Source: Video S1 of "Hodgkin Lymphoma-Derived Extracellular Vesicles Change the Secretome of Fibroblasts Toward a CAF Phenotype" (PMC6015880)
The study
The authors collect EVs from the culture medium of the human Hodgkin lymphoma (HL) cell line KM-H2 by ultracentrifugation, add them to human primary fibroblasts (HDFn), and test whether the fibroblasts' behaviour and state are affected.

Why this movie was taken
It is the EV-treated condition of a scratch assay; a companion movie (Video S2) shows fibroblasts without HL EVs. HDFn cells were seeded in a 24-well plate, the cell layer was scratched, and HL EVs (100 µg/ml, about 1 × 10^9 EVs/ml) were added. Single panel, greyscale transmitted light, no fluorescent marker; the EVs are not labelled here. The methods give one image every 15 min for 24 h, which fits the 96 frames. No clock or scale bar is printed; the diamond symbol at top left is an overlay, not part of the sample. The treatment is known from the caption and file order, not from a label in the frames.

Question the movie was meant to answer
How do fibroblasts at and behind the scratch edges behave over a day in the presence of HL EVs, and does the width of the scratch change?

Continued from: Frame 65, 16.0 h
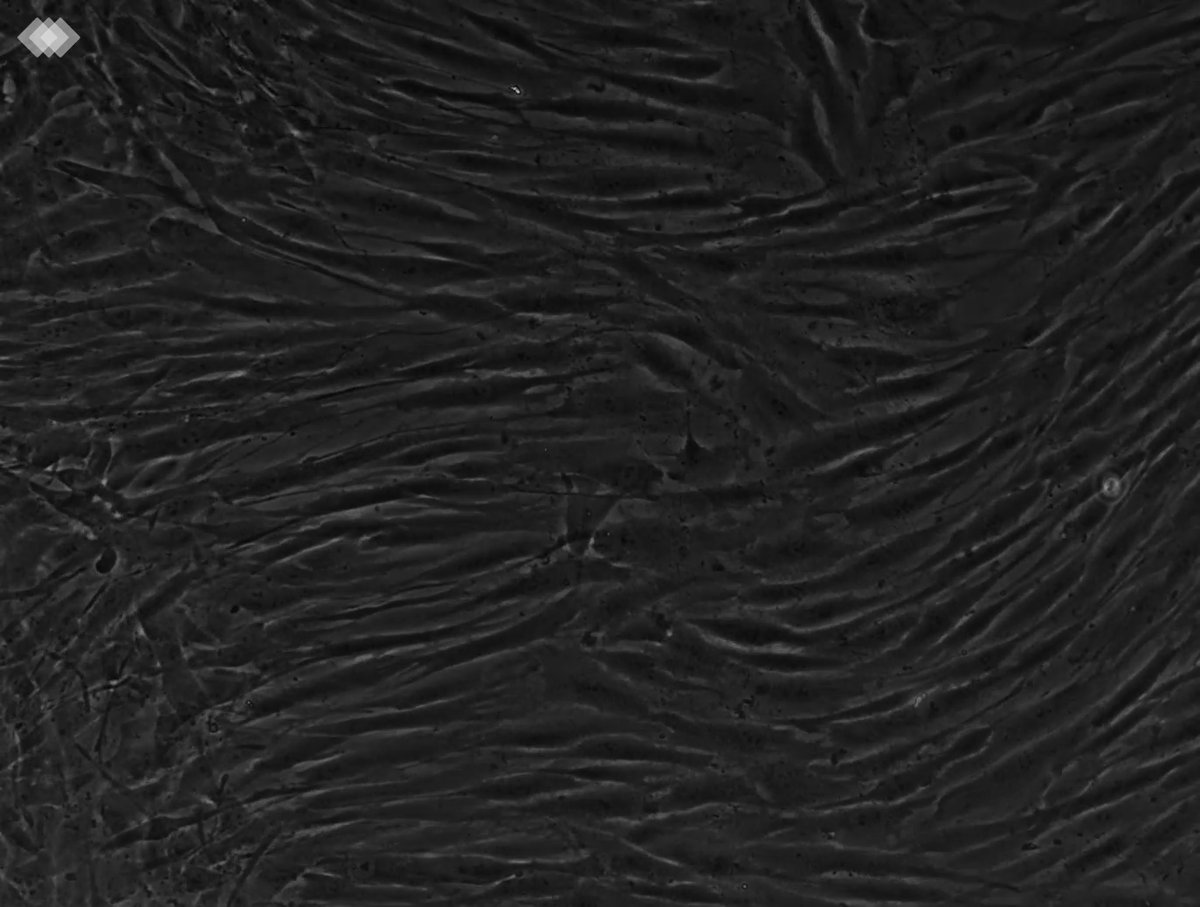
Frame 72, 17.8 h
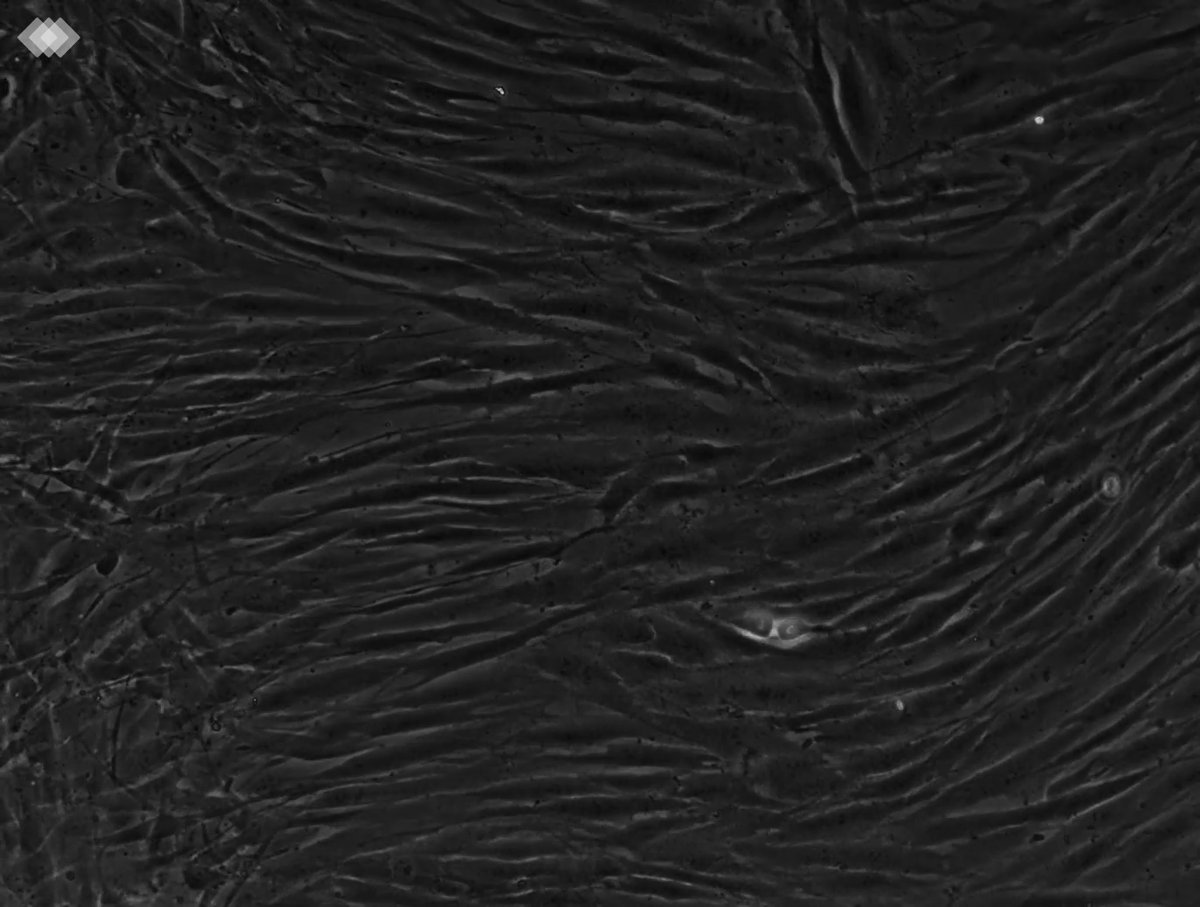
The closed fibroblast layer is refining its alignment rather than filling much new space, and some cells still divide despite crowding. Near the persistent round body, a fibroblast is a sphere by 17.0 h, becomes irregular at 17.2 h, and by 17.5 h has given way to dark, angular cytoplasm that is flatter still by 17.8 h. This speed fits mitosis and rapid re-adhesion, though the daughters are not cleanly separated. The round body itself does not change, again unlike a dividing cell.

In the former wound, a spindle thickens from 17.0 h and contains two rounded, bright lobes by 17.8 h while keeping tapered ends. It is probably dividing along the local grain, perhaps held long by its neighbours and residual adhesions, but blebbing is possible until the lobes respread.

The small triangular cell loses its distinct outline, and a pale, cross-grain cell becomes a darker, oblique one, probably as crowding steers it into line. In the upper patch, cross-grain spindles draw together and push their tips farther in, so motility persists locally.

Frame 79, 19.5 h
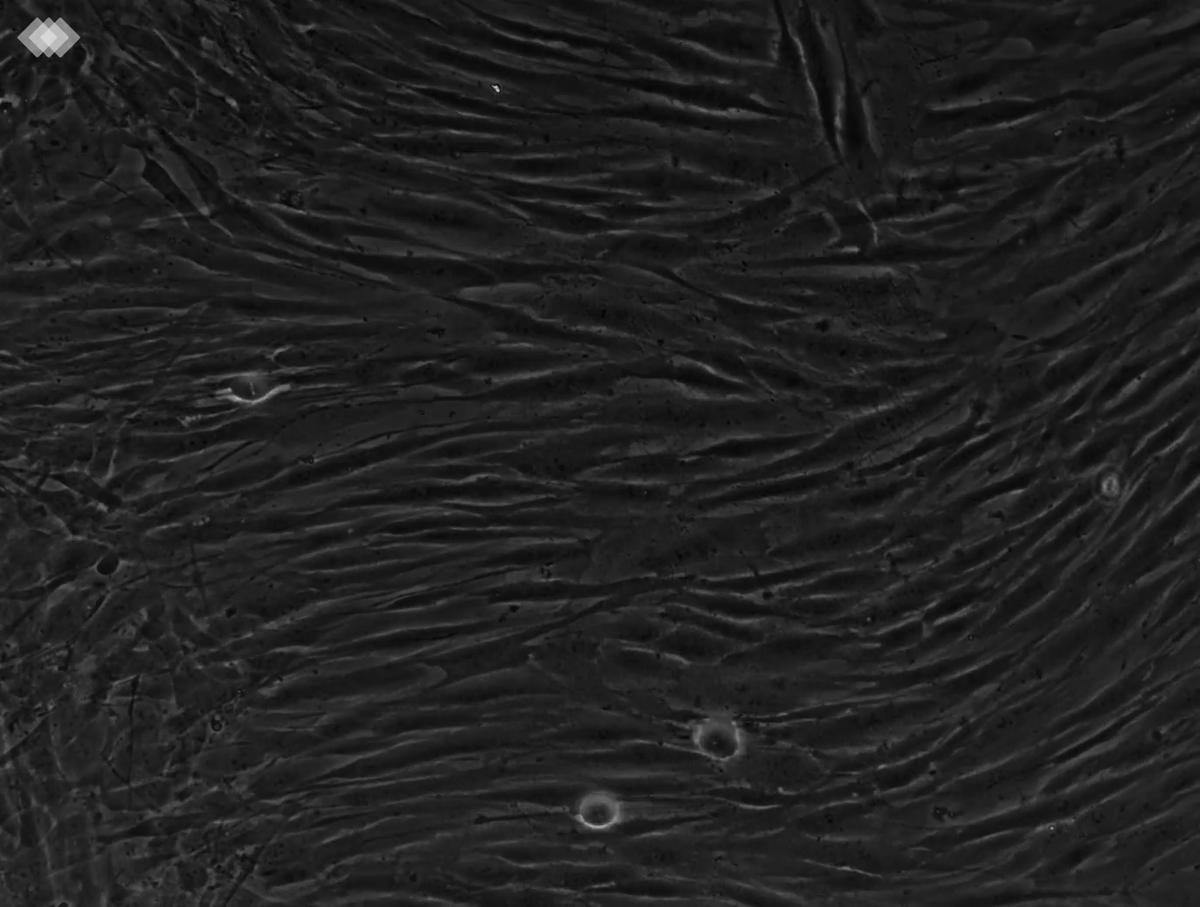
The closed fibroblast layer keeps dividing, so contact has not yet imposed a full proliferative stop. The two-lobed spindle flattens by 18.0 h, supporting division rather than blebbing in death. Two cells behind the facing margin are spheres at 18.0 h; one becomes lobed at 18.2 h, and both lose their rounded form by 18.5 h. Three more follow between 18.5 and 18.8 h: one in the lower layer rounds and then turns lobed, one toward the upper former wound goes from dark spindle to sphere, and one beside the persistent round body thickens and is lobed by 19.0 h. All are flat by about 19.2 h. Not every daughter pair is resolved, but this rapid recovery fits mitosis.

In the former wound's lower part, a dark, angular cell and a thickened spindle at 19.2 h become spheres by 19.5 h, with thin strands around the first, probably retraction fibres. These divisions come late enough that some cells could have started S phase after scratching and EV addition, though only untreated cells can test an EV effect.

In the upper patch, a small cell ahead of the cross-grain spindles separates and broadens while the spindle tip draws back, so local rearrangement continues.

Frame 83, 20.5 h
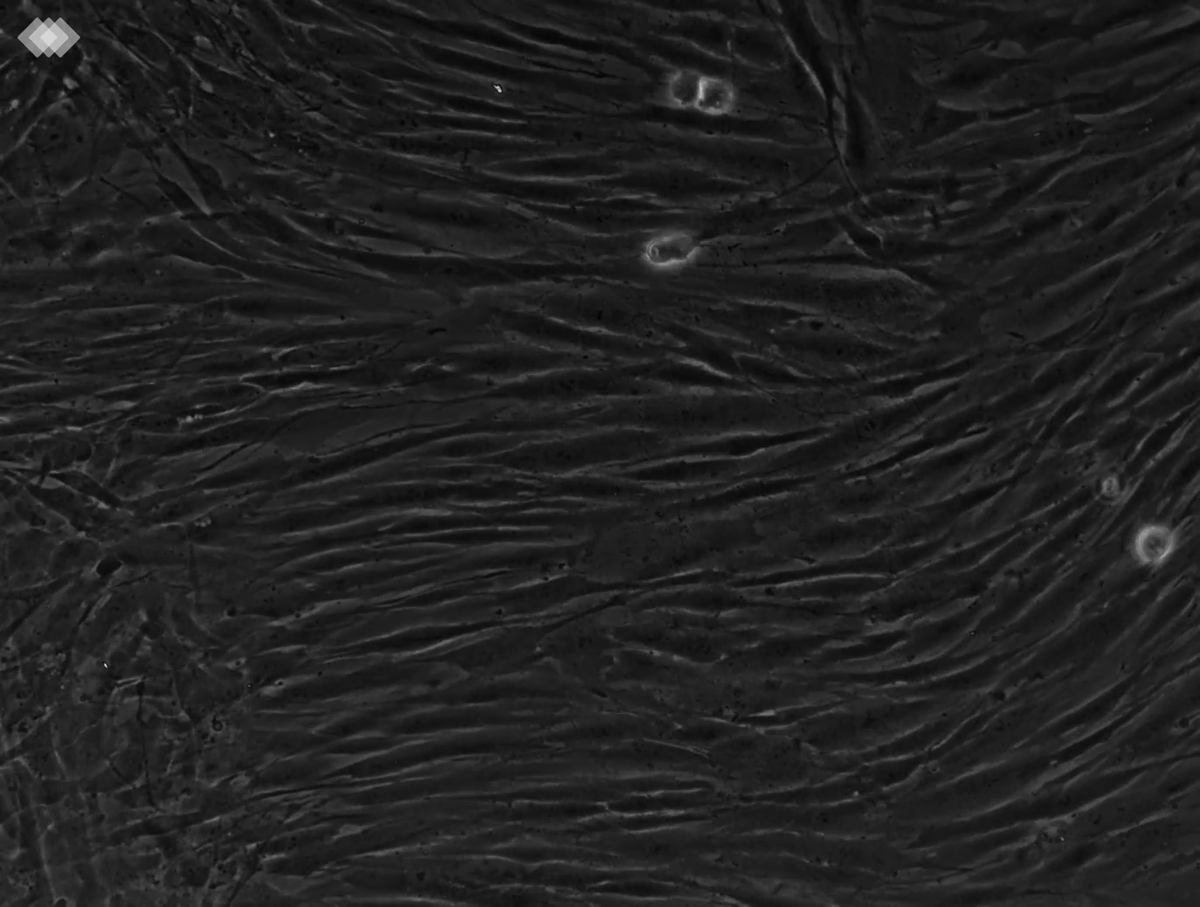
The closed layer shows another burst of division, with about eight fibroblasts rounding or dividing within an hour. Crowding has therefore not arrested cells already committed to mitosis. In the lower former wound, one sphere flattens by 19.8 h without clearly resolved daughters, while its neighbour becomes two bodies at 20.0 h and flattens by 20.2 h. Deep in the layer, a thickened cell blebs at 19.8 h but is flat by 20.0 h, favouring the cortical turbulence of cytokinesis over apoptosis.

Near the upper cross-grain spindles, one cell pairs by 20.0 h and respreads. Its neighbour stays spherical from 20.0 to 20.2 h, then forms two touching bodies along the local grain, probably because retraction fibres or neighbours orient its spindle. An oval cell below becomes lobed. Beside the persistent, unchanged round body, a spindle thickens at 20.2 h and is spherical at 20.5 h, probably entering mitosis.

The cross-grain spindles narrow and lengthen toward the small cell ahead, so local migration continues.

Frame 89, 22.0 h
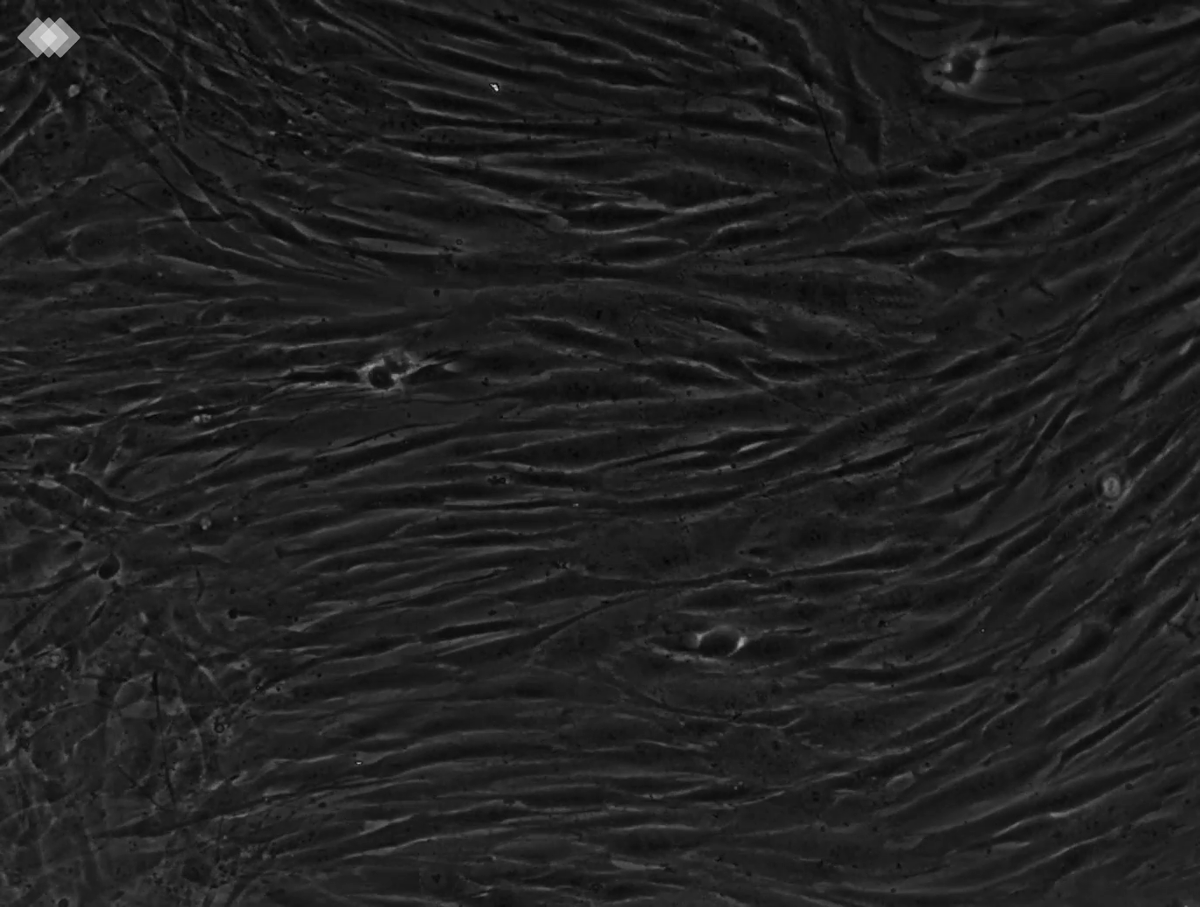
Division continues in the closed layer, with most rounded fibroblasts back in the sheet within about half an hour. The upper pair and the lobed oval cell below it are flat by 20.8 h. The sphere beside the persistent round body elongates at 20.8 h and flattens by 21.0 h, consistent with anaphase and rapid re-adhesion, while the round body again does not change. Deeper in the layer, another cell rounds by 21.0 h and is a thin, dark spindle by 21.5 h, probably after dividing.

Below the round body, a cell thickens by 21.2 h, turns lobed at 21.8 h and is nearly flat by 22.0 h. That recovery favours cytokinetic blebbing over apoptosis, although no daughters are resolved. Three more fibroblasts are at different stages at 22.0 h. One deep in the layer, rounded at 21.8 h, is now lobed, and another beside the upper patch is rounded with bright blebs, so both are probably in cytokinesis. A third, in the lower former wound, is an oval still holding processes at both ends, probably as mitotic rounding begins.

The upper cross-grain spindles draw back into a blunter, broader front, and the small cell ahead blends into its neighbours, suggesting crowding is redirecting them.

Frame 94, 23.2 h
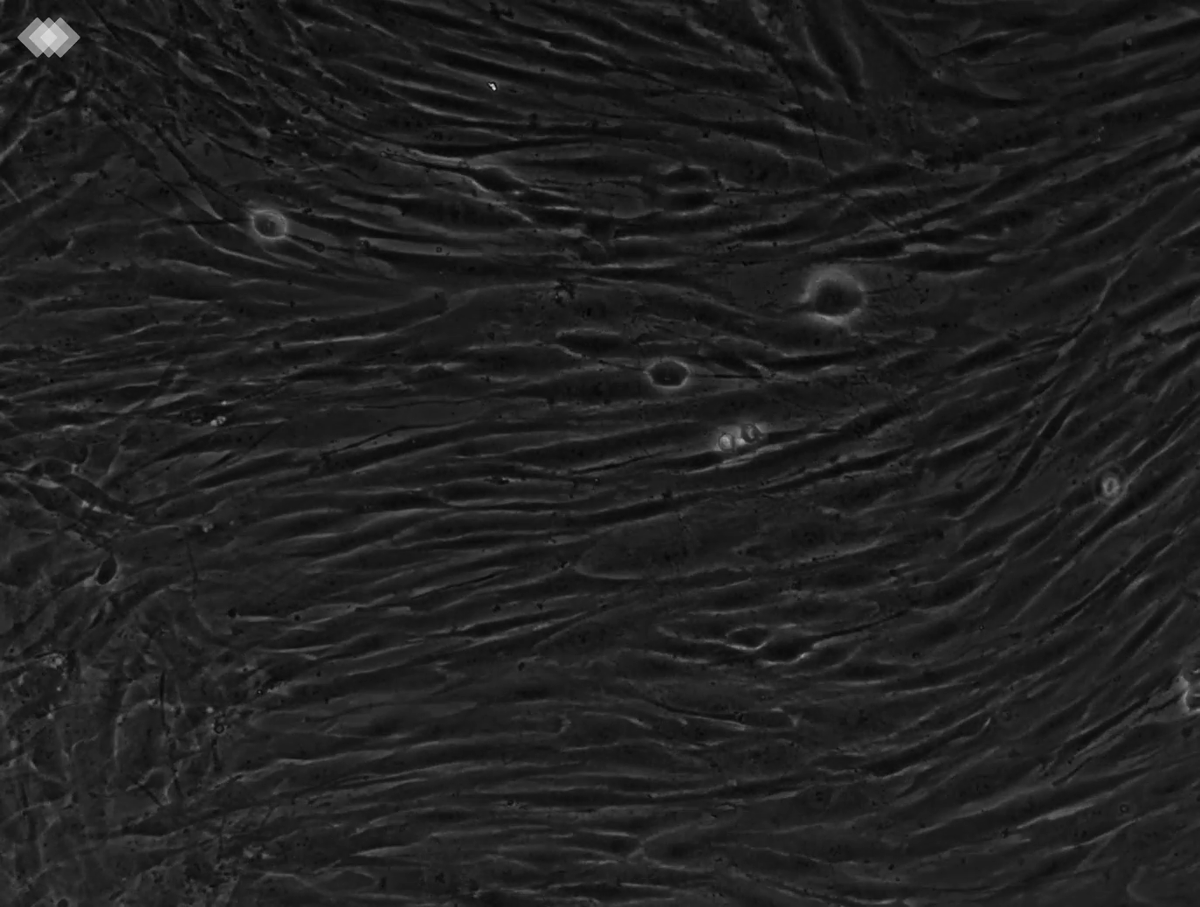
Mitosis continues in the closed fibroblast layer, with at least five cells rounded or dividing at 23.2 h, so crowding still does not stop committed cells. The two lobed cells of the last note are already spreading at 22.2 h, the one beside the upper patch as two dark bodies, while the oval one turns lobed at 22.2 h and flattens by 22.8 h. Another fibroblast near the lower edge thickens by 22.2 h and shows two separate dark bodies in flat cytoplasm by 22.8 h, the two daughters or their nuclei, so it divides without becoming a full sphere.

In the upper former wound, two neighbours become spheres at 22.5 h. One is lobed at 22.8 h and flattens; the other forms two bodies stacked across the grain at 23.0 h, which respread as parallel spindles by 23.2 h. Local alignment therefore biases division orientation at most. Nearby, a broad, flat cell gathers into an unusually large rounded body within about 15 minutes, probably through adhesion release and cortical contraction; its size may reflect a large or polyploid cell. Below it, a sphere becomes a lobed pair and another rounds with strands at both ends.

The cross-grain spindles withdraw further, while the persistent round body is unchanged. The wound stays closed, but any EV effect needs the untreated comparison.

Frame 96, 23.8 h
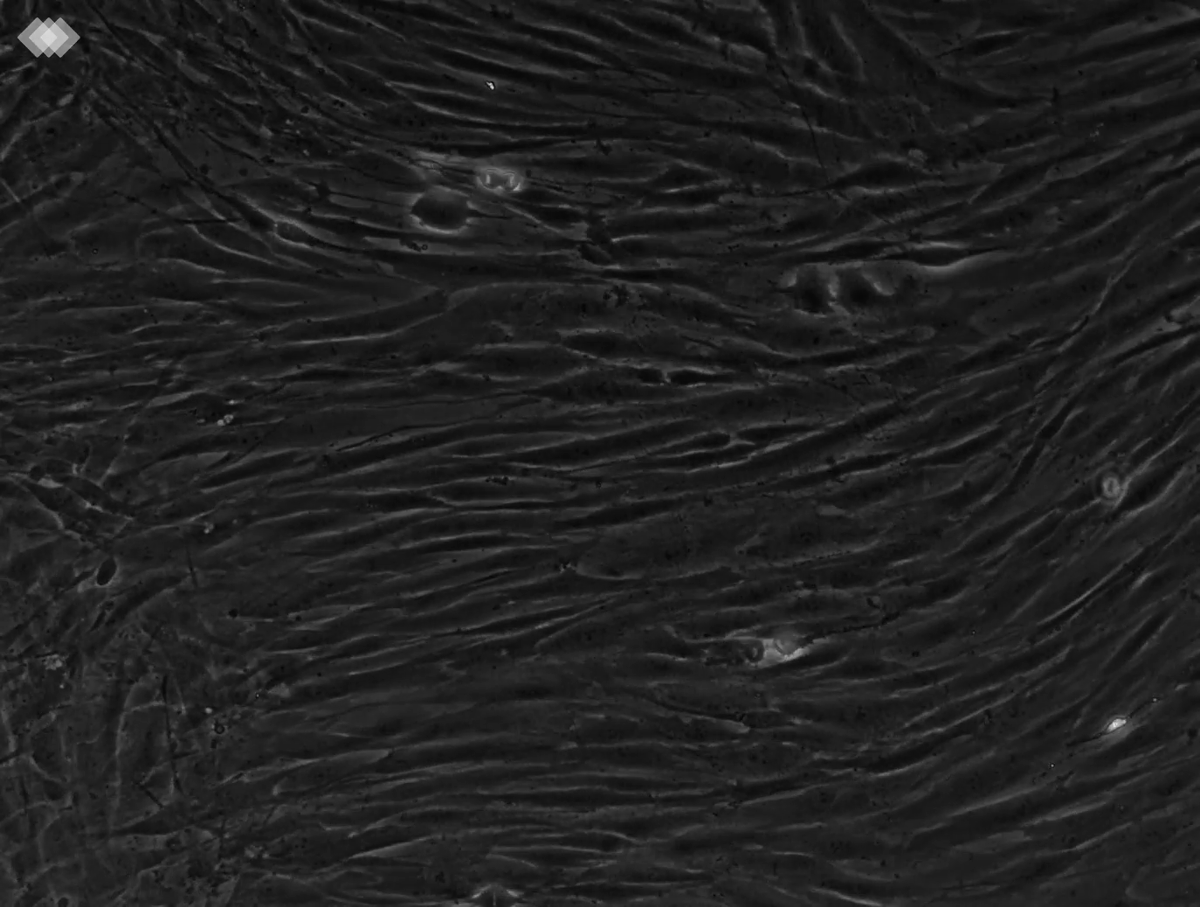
The closed fibroblast layer ends the day still dividing. The unusually large sphere stays round at 23.5 h and becomes two broad, dark lobes by 23.8 h. This supports mitosis, with the lobes probably being daughters already respreading, but does not explain the cell's size or establish its ploidy. The sphere with strands at both ends forms two touching bodies along the grain by 23.5 h, which flatten into tapered cells still close together by 23.8 h. The neighbouring lobed pair has already flattened into spindles.

New cells follow: an upper thickened fibroblast rounds by 23.5 h and looks paired at 23.8 h, while its neighbour gathers into a dark oval, probably starting to round. A lower one goes from thickened to sphere to lobed. The persistent round body still does not divide.

Over the day, motility closed the wound by about 16 h, with division adding cells before and afterward. Whether HL EVs sped closure or sustained division requires the untreated movie.

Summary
Fibroblasts close a wound mainly by crawling individually. Losing neighbours releases contact inhibition; actin protrusion, new adhesions and myosin II contraction then probably carry each edge cell forward. Here, edge cells spread within 0.8 h and both margins were advancing by 3.0 h. By 6.2 h the gap was about half its starting width, and by 9.0 h about a quarter. Protrusion was uneven, with leaders extending, retracting and turning independently. The first bridging contact came at about 10.5 h in the upper gap. The fronts met along much of the wound by 12.0 h, split the remaining space by 13.8 h and covered the last central pocket by about 16.0 h. From then on the cells packed and aligned, with local rearrangement in the upper patch.

Division ran alongside migration. Even leaders rounded up, divided and respread, one between 6.5 and 7.2 h, which cost that part of the front more than an hour. Mitoses continued after closure, with about eight cells rounding or dividing around 20.5 h and others still active at 23.8 h.

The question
With HL EVs present, edge fibroblasts migrate into the scratch from both sides, while cells behind them stay aligned and divide. The scratch narrows and closes. The 0.0 h frame shows a broad gap, 6.2 h about half that width, 9.5 h opposing tips close together, and 17.8 and 23.8 h a continuous layer.

The EV-free companion (Video S2) closes more slowly. By the same measure its gap still has 78% of its starting width at 6.0 h, against 51% here, and 68% at 9.0 h, against 27%. Isolated cells begin to bridge it at about 11-12 h, but bare patches remain at 23.8 h. The difference is not only a matter of a longer distance, because the gap also narrows about half as fast in absolute terms over the first 6 h. The comparison fits faster closure with HL EVs but does not prove it. The untreated gap starts about 18% wider, its edge cells are packed parallel to the scratch rather than partly pointing across it, each condition is one field, and the EVs are invisible. Untreated cells divide too, and division rates were not compared. Replicates with matched widths, density and alignment are needed.

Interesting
Fibroblasts keep dividing after closure (17.8–23.8 h). Contact may restrain the cell cycle only slowly, or serum or EVs may sustain it. I am confident that divisions persist, but not of the cause. EdU pulses and FUCCI reporters, with and without EVs, would separate new S-phase entry from earlier commitment. A proliferation block would show how much division aids closure, but mitomycin C strongly slowed dermal fibroblast migration in another study (PMC7529912), so the blocker must first be shown to spare motility.

Several dividing cells split along their former migration axis; at 9.5 h, two lobes lie in line with a rear strand. Retraction fibres are thought to guide spindle orientation in other cells (PMC7521479) and may do so here. My confidence is moderate, because the 23.0 h pair stacked across the grain. Tubulin and chromatin reporters, with laser cutting of fibres, would test this.

The closed layer's fibroblasts lie mostly across the former wound, bending into the oblique order of one original margin. Migration history may be stored in cell alignment or deposited matrix. The pattern is clear; the mechanism is a guess. Fibronectin imaging and orientation maps after blocking matrix assembly would test it.

